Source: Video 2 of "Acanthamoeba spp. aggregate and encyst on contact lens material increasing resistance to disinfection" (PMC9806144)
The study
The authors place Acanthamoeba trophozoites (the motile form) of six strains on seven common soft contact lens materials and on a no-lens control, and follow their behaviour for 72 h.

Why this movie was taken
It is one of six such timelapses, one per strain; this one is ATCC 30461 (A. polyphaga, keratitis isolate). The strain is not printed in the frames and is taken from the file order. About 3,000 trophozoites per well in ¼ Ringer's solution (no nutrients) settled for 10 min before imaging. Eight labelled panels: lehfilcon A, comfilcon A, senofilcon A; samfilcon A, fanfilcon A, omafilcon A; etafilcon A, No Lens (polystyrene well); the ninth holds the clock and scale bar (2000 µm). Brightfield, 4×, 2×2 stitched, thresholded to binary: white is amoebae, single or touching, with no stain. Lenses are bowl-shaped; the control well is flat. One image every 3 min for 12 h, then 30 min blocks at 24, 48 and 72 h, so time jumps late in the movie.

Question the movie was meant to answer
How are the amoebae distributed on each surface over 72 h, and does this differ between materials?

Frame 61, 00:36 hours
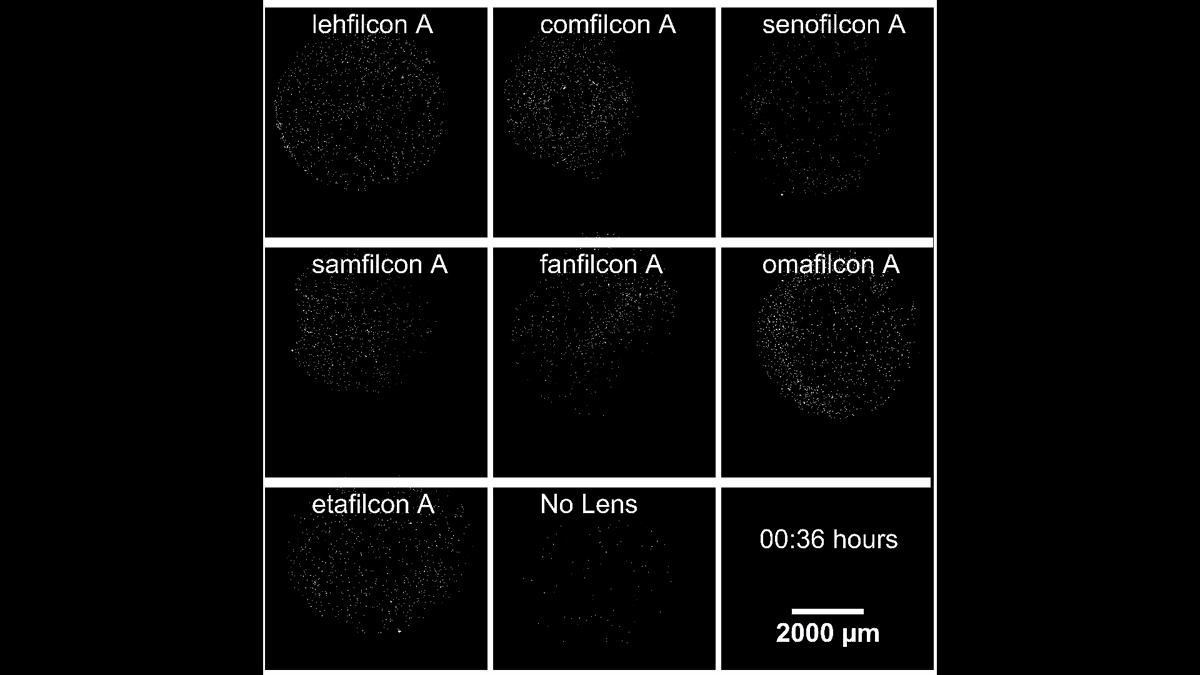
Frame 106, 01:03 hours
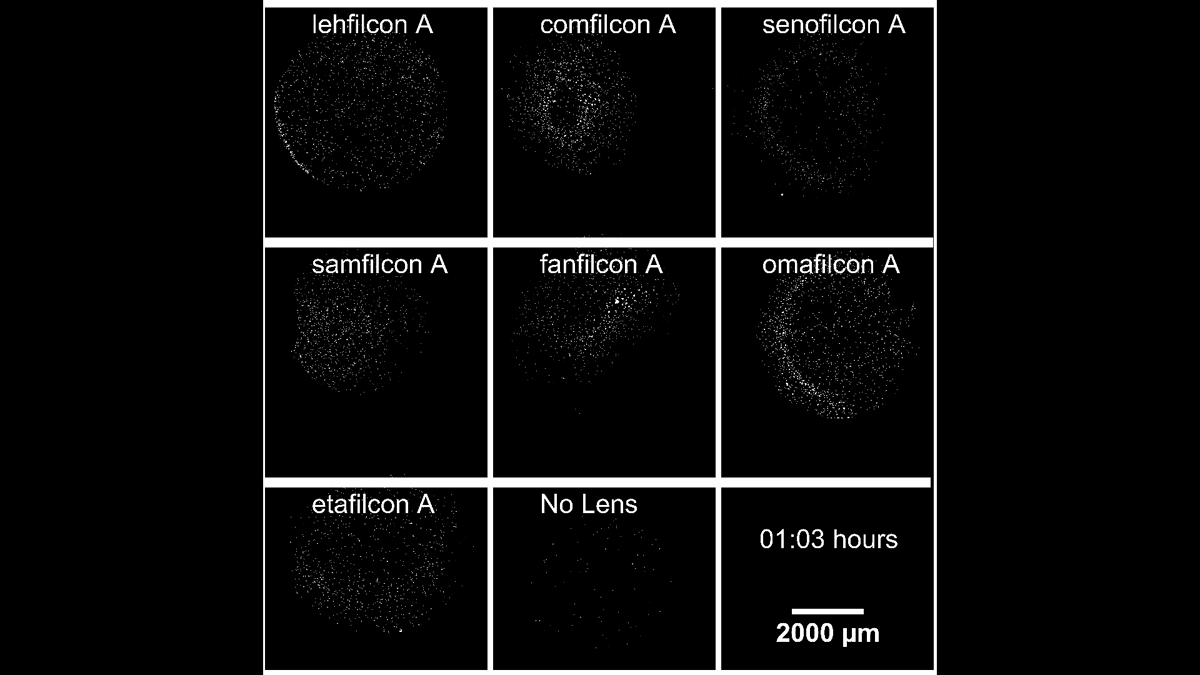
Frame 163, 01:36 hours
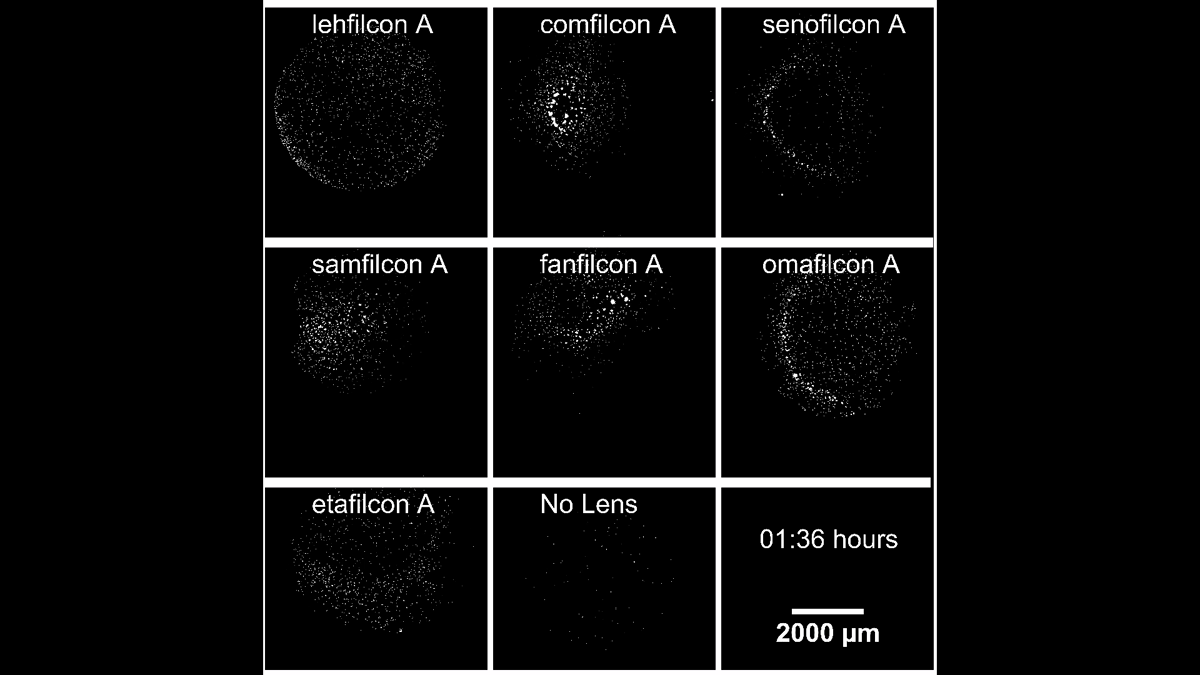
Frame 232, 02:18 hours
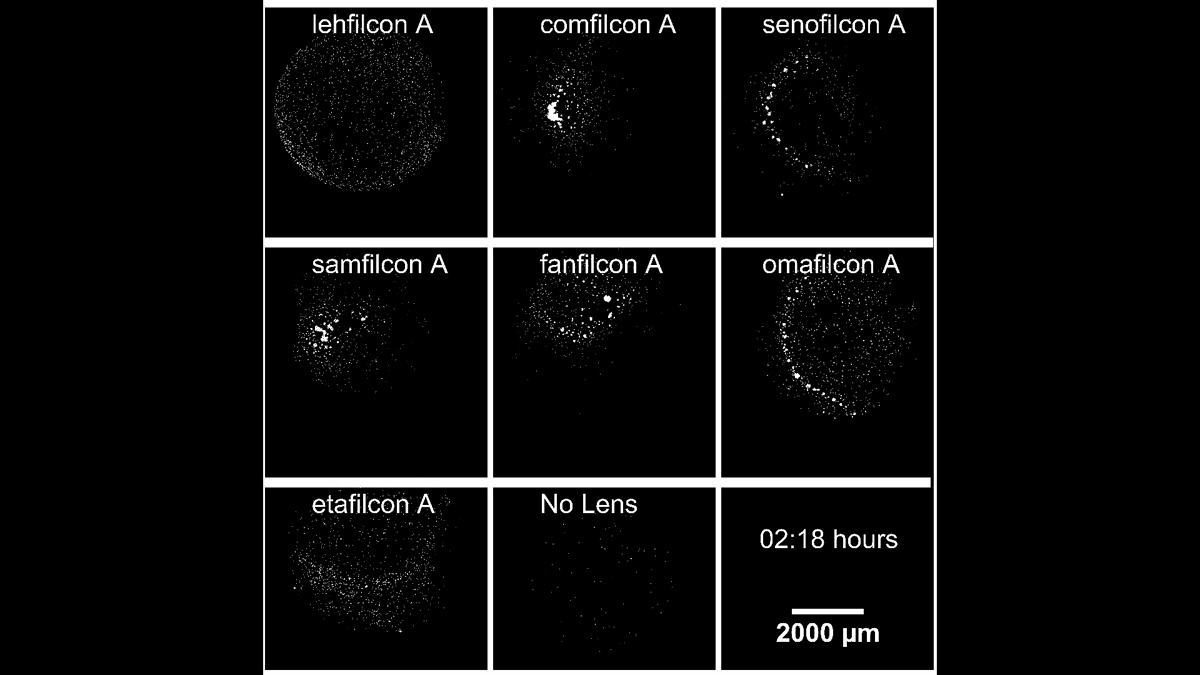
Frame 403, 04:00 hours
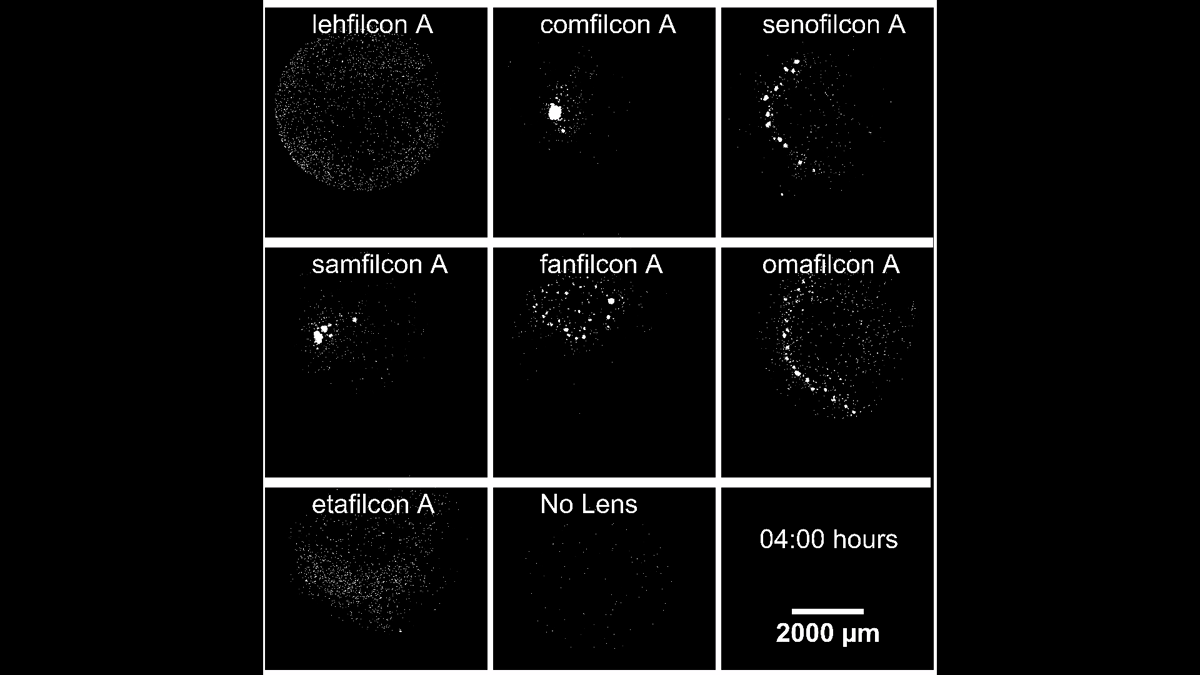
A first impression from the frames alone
A continuous band of amoebae breaks into a chain of roughly evenly spaced clumps. Smooth arcs become strings of beads, by eye a few hundred µm apart, while the line itself hardly shifts. Similar chains form on two different materials. This resembles a capillary-like or dewetting instability, or short-range capture with a fixed interaction length. A measurable wavelength would give the capture range or a cell-cell/cell-lens adhesion ratio, and nothing in the background predicts it.

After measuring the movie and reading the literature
Amoebae in a lens groove clump into beads
Amoebae that gather in a circular groove at the bottom of a contact lens turn into a string of clumps whose number then falls; no fixed spacing was found, and simple sticking on contact explains the pattern only in part.

The test that my first explanation needed came out mixed. Sticky random walkers that merge only on contact, started from the real cell positions, match the mean gap in 2 of 8 arcs; in 6 of 8 the real gaps are wider. So I keep only the broader claim that cells collect, stick and merge, and leave the capture range open.

What happens is real. On senofilcon A and omafilcon A (2 of 2 arcs named), amoebae first cover the lens, then collect into an arc, and between about 1.5 and 4 h the arc turns into clumps. Density along the senofilcon arc is near random until about frame 178 and then patchy; omafilcon follows more weakly. Four of five other movies show the same sequence, one only partly.

'Roughly evenly spaced' does not hold on senofilcon: 0 of 67 frames are more regular than random non-overlapping clumps. Omafilcon is mildly more regular (28% of frames), and its time-averaged beads more so, yet contact-only walkers come close (P 0.08-0.27). Senofilcon averages after frame 352 also look more regular against a simple null. A 15-bead chain with 20% jitter would always have been detected.

A selected wavelength is not supported. Gap does not follow band width over 8 arcs, though eight are too few to exclude it. Bead number falls with time in 8 of 8 arcs, only slightly in this movie, and the mean gap rises in 5 of 8. Kymographs of the other strains show merging tracks by eye; merges were not counted.

A longer capture range remains possible. Attraction over 112 um matches the gap in 5 of 8 arcs, but it makes senofilcon and three others too regular. Drift along the ring, absent from the model, could also widen gaps. Beads sit on earlier dense spots in only 1 of 8 arcs.

Sticking seems to depend on the material: one equally dense band, on lehfilcon in Video 1, touched at 1 h and dispersed by 2.3 h. That adhesion is the cause is inferred.

The paper explains the line itself: a slight lens wrinkle gives rings, and amoebae walk to the bottom of the bowl. Figures 2, 4 and 5 show the clump chains; Figures 3 and 6 give counts and sizes. I found no spacing or merging analysis in the parts read. The nearest opened paper outside it, PMC8389523, treats coalescence in simulated cell sorting.

Verdict: a repeatable pattern, mostly ordinary. The proposed wavelength and adhesion ratio are not supported.

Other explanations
(a) Instability with a selected wavelength, about 0.07. For: a narrow band beads; omafilcon is mildly regular; senofilcon later becomes more regular. Against: gap does not scale with band width over 8 arcs (Spearman -0.19, p 0.65, too few to exclude scaling), bead number falls in 8 of 8, mean gaps range 315-1138 um.
(b) Capture range longer than a cell, about 0.15. For: the 112 um model matches the mean gap in 5 of 8 arcs against 2 of 8 for contact only, and matches omafilcon CV (0.28). Video 1 samfilcon is more regular than every contact-only run (0.32 against 0.69), though also than every 112 um run (0.63). Against: the 112 um model is more regular than observed in all 8 runs for 4 of 8 arcs, senofilcon here included (0.30 against 0.52). Drift-driven merging could also widen gaps.
(c) Threshold or focus artefact, about 0.03. Against: clumps persist as tracks for hours. The binary movie cannot exclude some loss of out-of-focus cells.
(d) Lens texture pinning the beads, about 0.05. Possible on omafilcon, where beads barely move and sit on earlier fluctuations; in other movies beads drift.

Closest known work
Nearest: PMC9806144 (source, opened): same movies, ring attributed to a wrinkle, clumps shown and sized; what is left as new is the gap statistics, the falling bead number and the comparison with sticky walkers. PMC8389523 (opened in passages): simulated cell sorting in which domains grow by diffusion and coalescence; same class of mechanism, but simulated, two-dimensional, two cell types. PMC6988830 (opened in passages): time-lapse of Acanthamoeba aggregation after giant-virus infection; same genus, different trigger, no spacing. PMC8046813 (abstract only): a toroidal liquid film breaking into droplets; looks alike, surface-tension driven. Five searches found no paper on bead spacing of Acanthamoeba in a groove.

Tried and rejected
A fixed wavelength: 67 frames, five size cuts, 4 arcs; width scaling over 8 arcs. Frame 352 of omafilcon alone gives CV 0.20, but the frames sampled before and after give 0.36 and 0.45, so it was not used. My earlier conclusion that contact-only sticking settles the spacing rested on 2 arcs and was withdrawn after 8. Pre-existing fluctuations as the general cause: 1 of 8. Gap against linear cell density: Spearman -0.55, p 0.16, inconclusive. Mass-catchment correlation: uninformative. Video 5 samfilcon and omafilcon have few beads late (3-7), so their gaps are unreliable.

